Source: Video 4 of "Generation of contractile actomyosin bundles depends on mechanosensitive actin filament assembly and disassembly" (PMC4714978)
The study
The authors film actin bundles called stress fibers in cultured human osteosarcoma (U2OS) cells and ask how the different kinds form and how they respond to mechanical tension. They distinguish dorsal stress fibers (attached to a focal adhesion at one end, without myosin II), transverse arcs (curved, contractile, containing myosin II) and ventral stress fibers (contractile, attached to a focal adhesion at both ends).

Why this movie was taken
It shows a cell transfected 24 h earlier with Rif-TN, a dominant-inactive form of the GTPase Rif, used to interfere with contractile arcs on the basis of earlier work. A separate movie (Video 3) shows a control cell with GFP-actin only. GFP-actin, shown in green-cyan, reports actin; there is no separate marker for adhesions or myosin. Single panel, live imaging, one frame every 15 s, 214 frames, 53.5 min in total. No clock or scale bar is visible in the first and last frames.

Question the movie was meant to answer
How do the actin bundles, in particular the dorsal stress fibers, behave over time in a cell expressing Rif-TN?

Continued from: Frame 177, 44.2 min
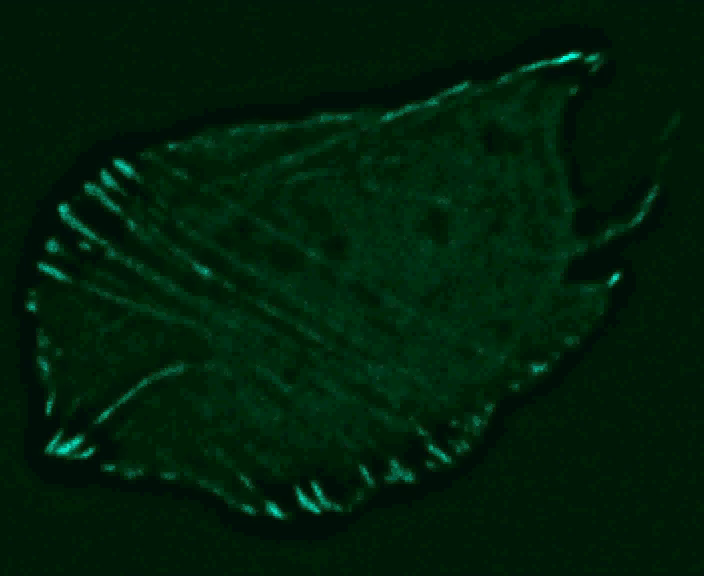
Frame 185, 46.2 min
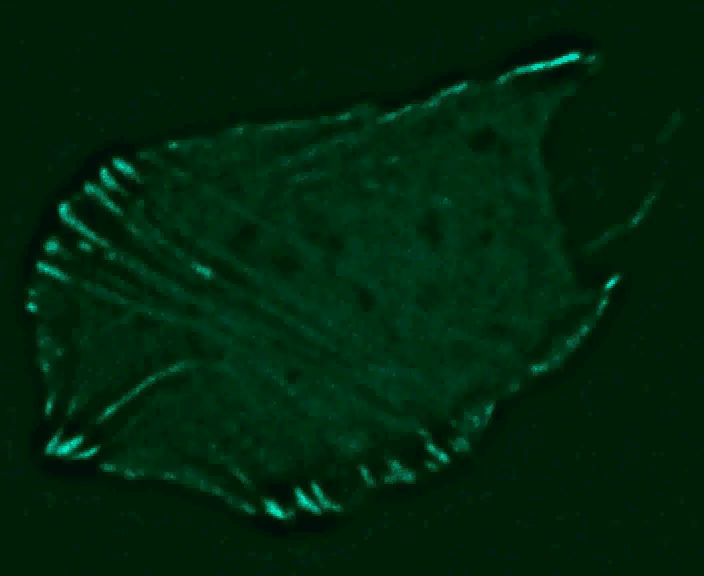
The cell's distal margin relaxes from fast recoil into slow retraction, settling into one smooth concave arc between the upper tip and the remaining lower anchor. The upper part keeps creeping inward, while the small notch below becomes shallower. This shape suits a free edge whose cortical and membrane tension is borne by its two flanking anchors.

The stretched strand loses its tapered base on the cell by about 45.0 min and then dims, while its outer part stays put. It has probably broken or thinned beyond detection, leaving material attached to the substrate, which supports the retraction-fiber reading.

Actin along both flanks is redistributed: the edge bundle at the upper tip becomes more solid, and the spotted lower margin forms a nearly continuous line by 46.2 min. Load-driven reinforcement is plausible, though focus could contribute.

The dorsal-type fibers' outer tips, the actin knot and the bowed corner fiber remain in place, so even this lost anchorage does not visibly shift that array.

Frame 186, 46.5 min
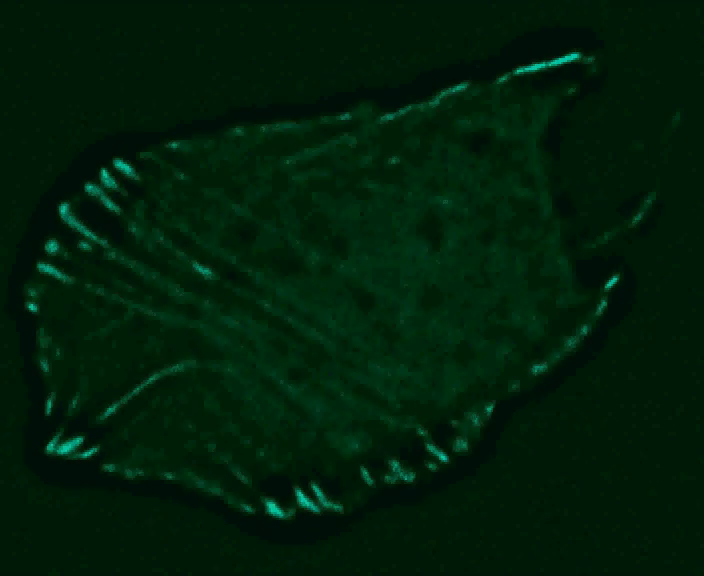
The cell's anchored network holds still over these 15 seconds, and the distal margin keeps its concave shape without measurable further retraction. The flanking anchors therefore seem to be bearing the edge tension for now. The long fibers' outer tips and the actin knot do not move. The stranded actin outside the cell stays where it was, as expected of material stuck to the substrate.

The bowed corner fiber can be followed a little farther past its bend toward the long fibers, but diffuse GFP-actin has dimmed at the same time, so better contrast explains this more readily than growth. In both frames a dim gap separates its dense shaft from the corner anchors, so the nearly continuous shaft I described at 27.4 min no longer holds. The dense segment may have been carried inward ahead of sparser new actin, which would fit slow growth from the adhesion, but partial loss of the connection or a local focus difference could also leave this gap.

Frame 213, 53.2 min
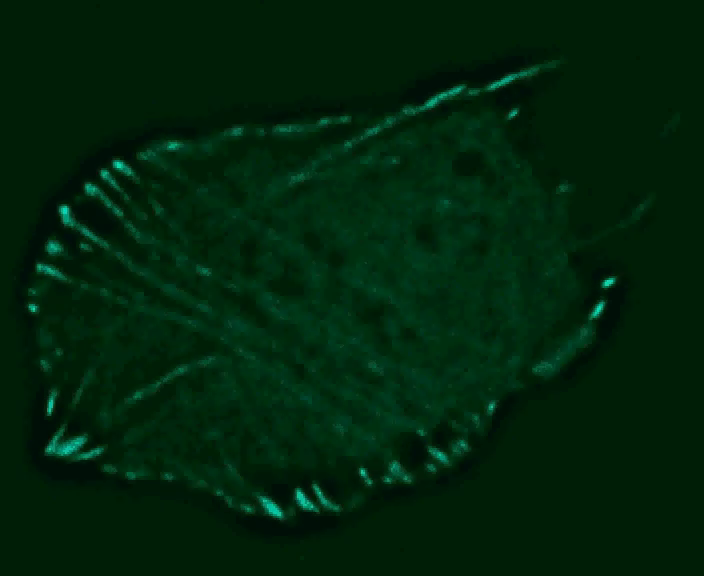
The cell lets its upper distal tip slide back while a long bundle consolidates behind it. The outermost actin thins and shortens inward, probably as that adhesion slides or disassembles. Between about 48.7 and 50.2 min, the edge bundle becomes continuous with a formerly separate inner fiber, and by 53.2 min this span leaves the edge and runs into the cell. End-to-end joining or recruitment under tension would fit; without a myosin marker, I cannot call it ventral.

The margin below the tip withdraws while its lower part creeps outward to meet the thin stranded fiber, straightening the edge. Two compact actin spots appear along it by about 52 min, possibly new adhesions. Near the lower anchor, actin condenses into two foci beside a diffuse, probably ruffling lobe.

At the lower corner, one fiber leaves as another starts. The old dense segment shifts inward at both ends and dims, widening its gap from the anchor, which favours transport over loss of its outer part alone. A thin new fiber extends from beside the corner anchors toward the long fibers, probably renewed dorsal-type assembly. The actin knot fades without moving, and the long fibers' outer tips stay fixed.

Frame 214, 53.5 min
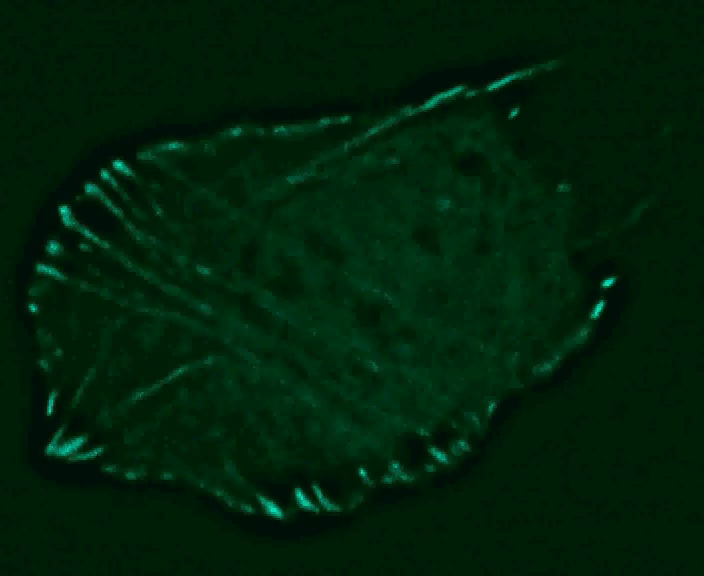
The cell ends the movie with its anchored network essentially still over these 15 seconds. The long fibers' outer tips, the corner fiber's gap from its anchor, the span leading inward from the upper distal tip and the compact spots on the distal margin all hold position. Beside the lower distal anchor, the diffuse lobe narrows to a thin actin line along the edge. This fits a ruffle flattening, though GFP-actin dims across the cell too, so focus may contribute. Several inner fibers look crisper for probably the same reason.

Over 53 minutes, the dorsal-type fibers kept stable outer tips, yet actin moved slowly inward along several shafts, so assembly at adhesions probably continued with Rif-TN. The uppermost fiber instead disassembled, one fiber reversed its direction of movement, and the corner fiber grew with a bow, as expected under low tension. No clear arcs swept inward, consistent with weakened arcs, but the distal recoil shows that some tension remained. One cell cannot show how much of this is due to Rif-TN.

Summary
Stress fibers in this U2OS cell are anchored at edge sites, presumably focal adhesions. In these cells, dorsal fibers elongate from leading-edge adhesions and often connect to transverse arcs at their other end (PMC3718327).

Under Rif-TN, most long-fiber tips stayed fixed for 53.5 min, but actin moved along the shafts. In the first 15 min, bright stretches in the fiber beside the knot's moved inward by over half the length of its dense tip, and others moved similarly. The uppermost fiber did not flow; its outer half faded from the start and was nearly gone by 20.6 min. No clear arc swept inward. The oblique bundle was largely lost by 20.6 min and the curved fibers meeting it by about 33 min, probably through disassembly, with focus contributing.

The lower-corner fiber bowed from about 17 min, and its dense segment extended steadily from 22 to 40 min and then moved away from its anchor. A thin new fiber appeared there after about 46 min. The distal edge notched from 31 min and recoiled around 44 min. By 50.2 min, edge and inner bundles had formed one long span.

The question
The movie answers partly. Dorsal-type fibers persist with Rif-TN, and several keep transporting actin inward from fixed tips, as expected if assembly at adhesions continues (0.0, 13.8 and 39.2 min). Behaviour is uneven: the uppermost fiber disassembles, one fiber reverses, and the corner fiber grows bowed, suggesting low tension, though a sideways pull remains possible. I saw none become clearly ventral.

In the study's control cell, thick curved bundles sweep inward with dorsal fibers attached to them. Nothing comparable happens here, consistent with weakened arcs. The two movies' scales are unknown to me, so I do not compare speeds. Without myosin or adhesion markers, fiber types are inferred, and one cell per condition cannot show that Rif-TN caused the difference.

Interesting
1. The actin knot barely moves for 53 min although actin in neighbouring shafts, and early on along its own shaft on both sides, moves inward. It began as a separate spot beside the shaft, so it is probably held by the substrate and may clamp the bundle. I am sure of the immobility, less of the cause. Imaging paxillin and photobleaching actin on both sides of the knot would test this.

2. The distal edge twice hollowed after small actin spots faded (about 11 and 29–33 min), then recoiled near 44 min. This suggests stepwise adhesion failure under residual tension. I am fairly confident of the order, less of the cause. Paxillin imaging with traction-force microscopy, plus blebbistatin to test myosin's role, would address it.

3. In the fiber between the knot's and the uppermost one, actin moved inward for about 15 min, stopped, then moved back toward its outer anchor until about 33 min, after the fiber had nearly reached bundles at the far margin. Actin may have begun to enter from the far end, or the fiber shortened. I am fairly sure of the reversal, unsure of the mechanism. Photoactivated actin marks with myosin light chain imaging would separate these.

